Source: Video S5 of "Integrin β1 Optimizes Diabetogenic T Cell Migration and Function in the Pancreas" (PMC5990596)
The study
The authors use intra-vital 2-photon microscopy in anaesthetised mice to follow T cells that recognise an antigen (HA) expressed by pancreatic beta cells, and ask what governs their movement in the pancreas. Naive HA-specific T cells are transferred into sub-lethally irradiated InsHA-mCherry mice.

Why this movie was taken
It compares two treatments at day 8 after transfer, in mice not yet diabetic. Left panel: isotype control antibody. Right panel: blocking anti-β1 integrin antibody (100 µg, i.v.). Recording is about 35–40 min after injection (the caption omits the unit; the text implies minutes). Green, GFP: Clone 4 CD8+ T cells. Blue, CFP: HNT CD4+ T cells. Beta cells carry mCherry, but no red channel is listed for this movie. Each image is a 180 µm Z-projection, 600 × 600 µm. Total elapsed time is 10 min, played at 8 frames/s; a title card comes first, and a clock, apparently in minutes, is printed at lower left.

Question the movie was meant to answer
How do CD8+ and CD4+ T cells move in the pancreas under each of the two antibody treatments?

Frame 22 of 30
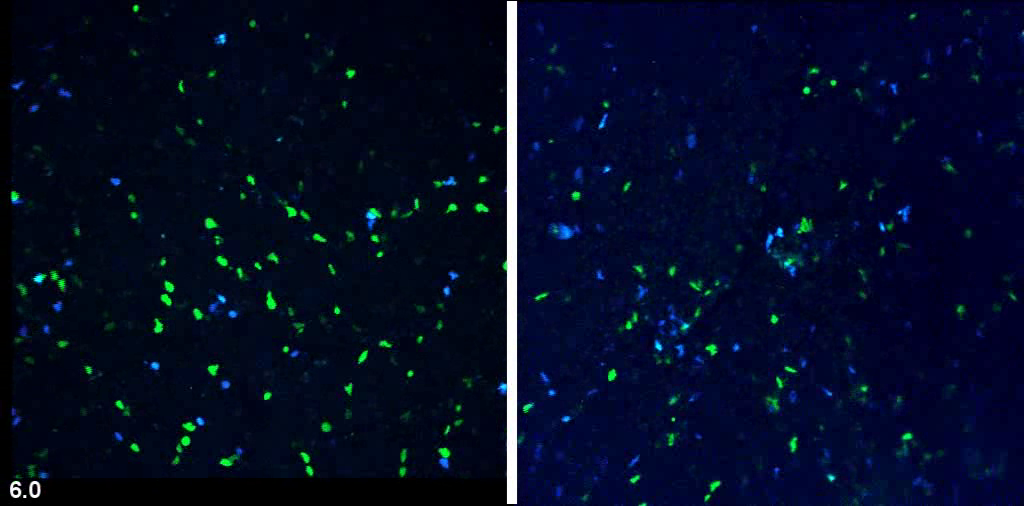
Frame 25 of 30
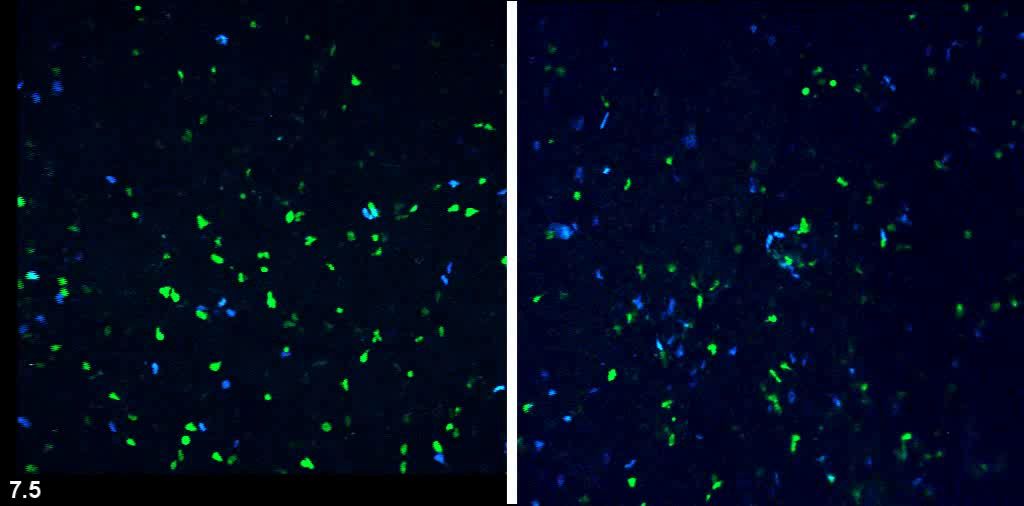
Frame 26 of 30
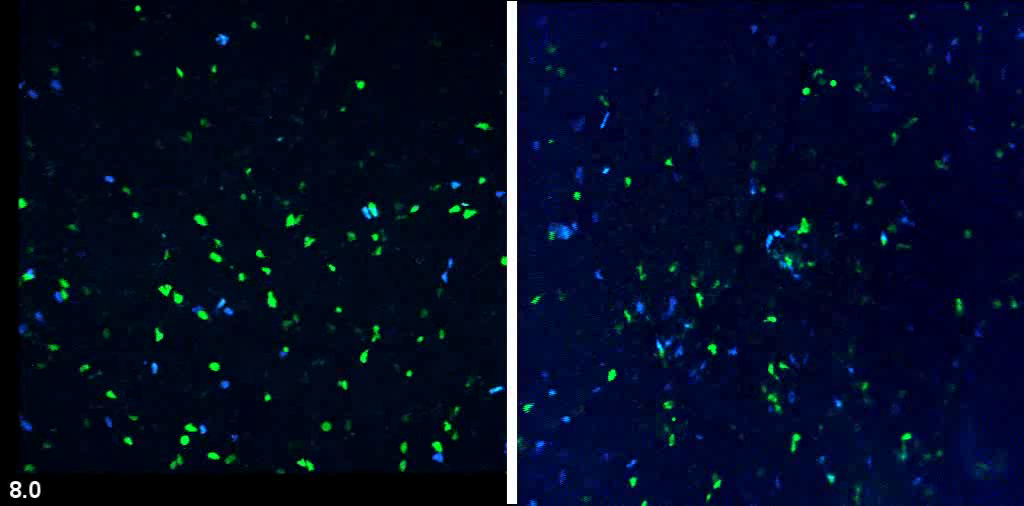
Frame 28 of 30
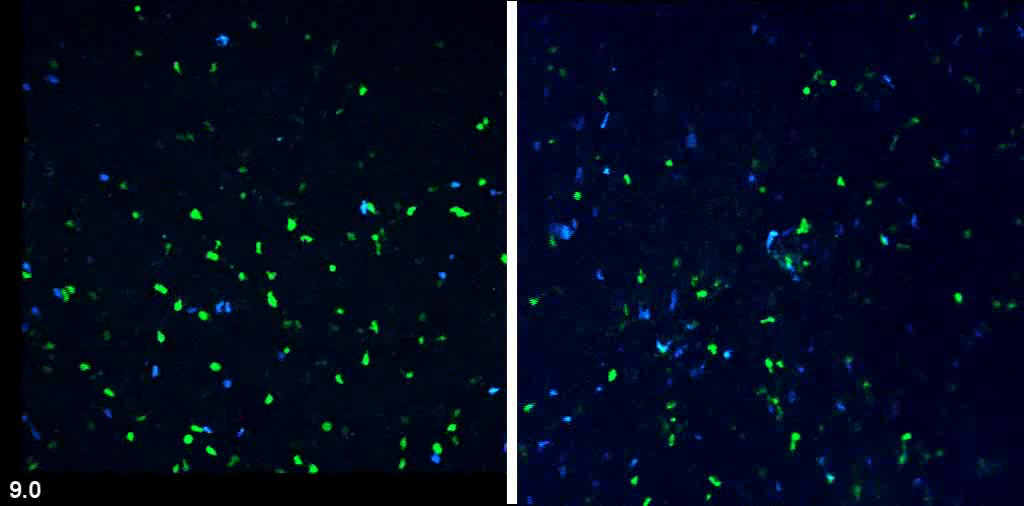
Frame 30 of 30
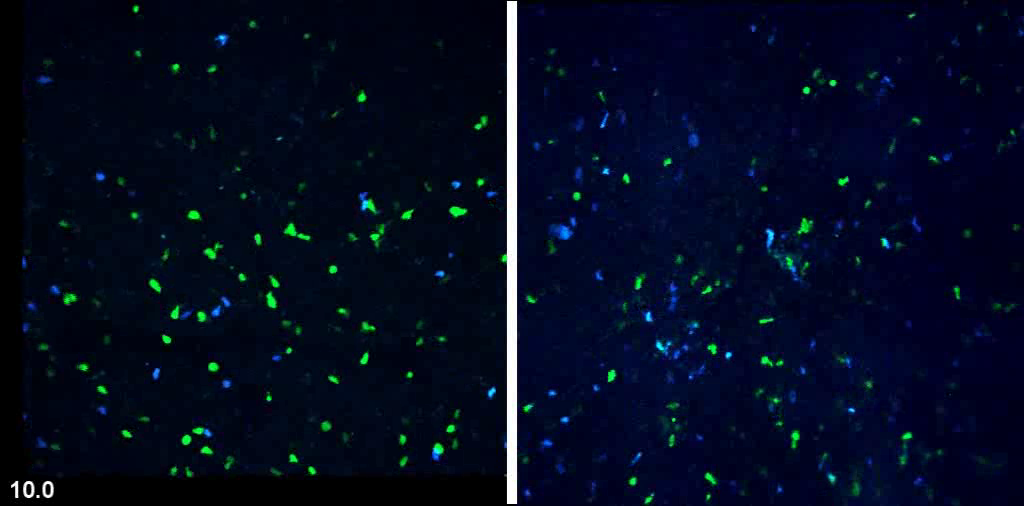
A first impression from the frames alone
Clone 4 cells join a CD4+ group one after another and form a mixed, nearly alternating row. Seen: an HNT group that starts without a Clone 4 cell in it spreads out as one HNT cell extends away. One Clone 4 cell moves in and stays between HNT cells from about frame 24. A second descends from a nearby Clone 4 pair and reaches the end of the group around frames 28-30. The last frame shows a row of Clone 4, HNT, Clone 4 and two HNT cells, roughly 60 µm long in projection. The notes mention the CD4+ pair but not the arrival of CD8+ cells. Inference: this could be attraction by CD4-derived or presenting-cell chemokines, or cells using the same ductule, septum or vessel wall. Chance crossing in a dense field is a serious alternative.

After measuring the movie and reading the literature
Mixed T-cell row forms, most likely by chance
In an inflamed mouse pancreas, three helper T cells and two killer T cells came to lie in one short mixed row, but killer cells in that recording neither headed toward helper cells nor reached them more often than shuffled cell labels predict.

What is missing comes first. Depth, vessels, collagen and presenting cells are not in this file, so neither contact nor cause can be shown. This is one event.

Effector CD8+ (Clone 4) and CD4+ (HNT) T cells crawl through inflamed exocrine pancreas. The first reader saw two CD8+ cells join a CD4+ group and form a nearly alternating row, and offered attraction, a shared path or chance.

The row is there. In the last isotype frame, five cells read CD8, CD4, CD8, CD4, CD4 over 62 µm, scattered 4.4 µm about a line. A row-finder given every cell returned only this one. Frames are not repeated.

Its history differs from the account. Only one of the two CD8+ cells clearly travels in: it moves 37 µm and sits beside a CD4+ cell from about frame 28. The other moved 9 µm while a CD4+ cell slid 40 µm past it, and it was already a neighbour at the start. Two CD4+ cells overlap in frames 18-23, so their identities are by eye.

Such rows are no commoner than with shuffled colours in this panel, S6 and S2. CD8+ cells show no heading bias toward CD4+ cells in any of five panels. In this panel arrivals are 19 against 16.5 ± 3.6 when whole tracks are relabelled, and no panel exceeds its null. Steering 10 of 102 CD8+ tracks would have shown here (z=2.5), but hardly in the other panels, so their nulls are weak. CD8+ cells do not slow beside CD4+ cells.

One measurement points the other way: against displaced tracks, arrivals are in excess in three of five panels. That control moves tracks into emptier tissue, and relabelling removes the excess. Arrivals matching departures shows only no net accumulation.

The paper does not plot the arrangement: Figure 5 and Figures S5 and S6 show speed, directionality or displacement. Its Discussion mentions T cells following each other, data not shown, and Figure 3 shows tracks aligned to large vessels. The group's companion paper reports three-cell CD4+/CD8+/APC contacts in fixed tissue of the same model and raises attraction. What remains new is watching one mixed row form.

I commit to chance ordering in crowded tissue, with or without a shared path, at about 80%. Rare or weak local attraction, about 12%, is not excluded.

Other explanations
1. Local attraction of Clone 4 cells by HNT cells or an unseen presenting cell: about 12%. For: 1 of 2 Clone 4 cells came 37 µm and was beside an HNT cell for the last frames; CD4+/CD8+/APC contacts exist in this model; displaced-track excess in 3 of 5 panels. Against: no heading bias, no relabel excess, no slowing. Rare or weak attraction is not excluded.
2. The HNT cell moves toward Clone 4 cells: about 5%. For: it makes the largest move, 39.5 µm. HNT headings were not tested.
3. Pure projection overlap at different depths: compatible with the main explanation, untestable. The extended HNT cell is dimmer, which may be depth or expression.
4. Drift, repeated frames or codec artefact as cause: about 3%. Frames differ throughout 11-30, neighbours move in different directions, a nearby dim object is static. Frames 1-10 are the title card.
Shared path along a fibre or vessel is part of the main explanation: seen in S3/S4 and measured near vessels in Figure 3, but unseen in this field.

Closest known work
PMC5778106 (opened passages): nearest. Same group, same Clone 4/HNT model, day 8. In fixed exocrine pancreas about 27% of HNT and 9% of Clone 4 cells were in three-cell CD4+/CD8+/APC contacts, and the authors suggest CD4+/APC clusters may attract CD8+ cells. Left as new: only that one such mixed arrangement, without proven contact, is seen forming live.
PMC5990596 (source, opened): T cells following each other; guidance by vessels and fibres. Differs: order by cell type not reported.
PMC5501581 (opened passages): CD4/CD8/dendritic cell complexes imaged in spleen. Differs: spleen, naive CD4+ cells.
PMC7669268 (opened passages): cytotoxic T cells recruit one another via CCL3/CCL4 and CCR5. Differs: tumour, homotypic.
PMC7393769 (search abstract only): CD4+ migration and fibronectin in inflamed skin.

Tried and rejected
Heading to nearest HNT: null in 5 of 5. Heading to nearest Clone 4: p=0.033 in anti-β1 and 0.013 in RGD, 2 of 10 uncorrected tests, not pursued. Slowing near HNT: none; RGD and anti-β1 cells were if anything faster near HNT (1.94 vs 1.46; 5.18 vs 3.71), within-track differences not significant. Row excess over uniform positions: rejected, cells are not uniform. Displaced-track arrival excess: 3 of 5 positive, gone under relabelling. Arrivals vs departures: I first read it as evidence against attraction; withdrawn, it shows only no net accumulation. Blue-channel registration and automatic identity of overlapping HNT cells: unreliable.

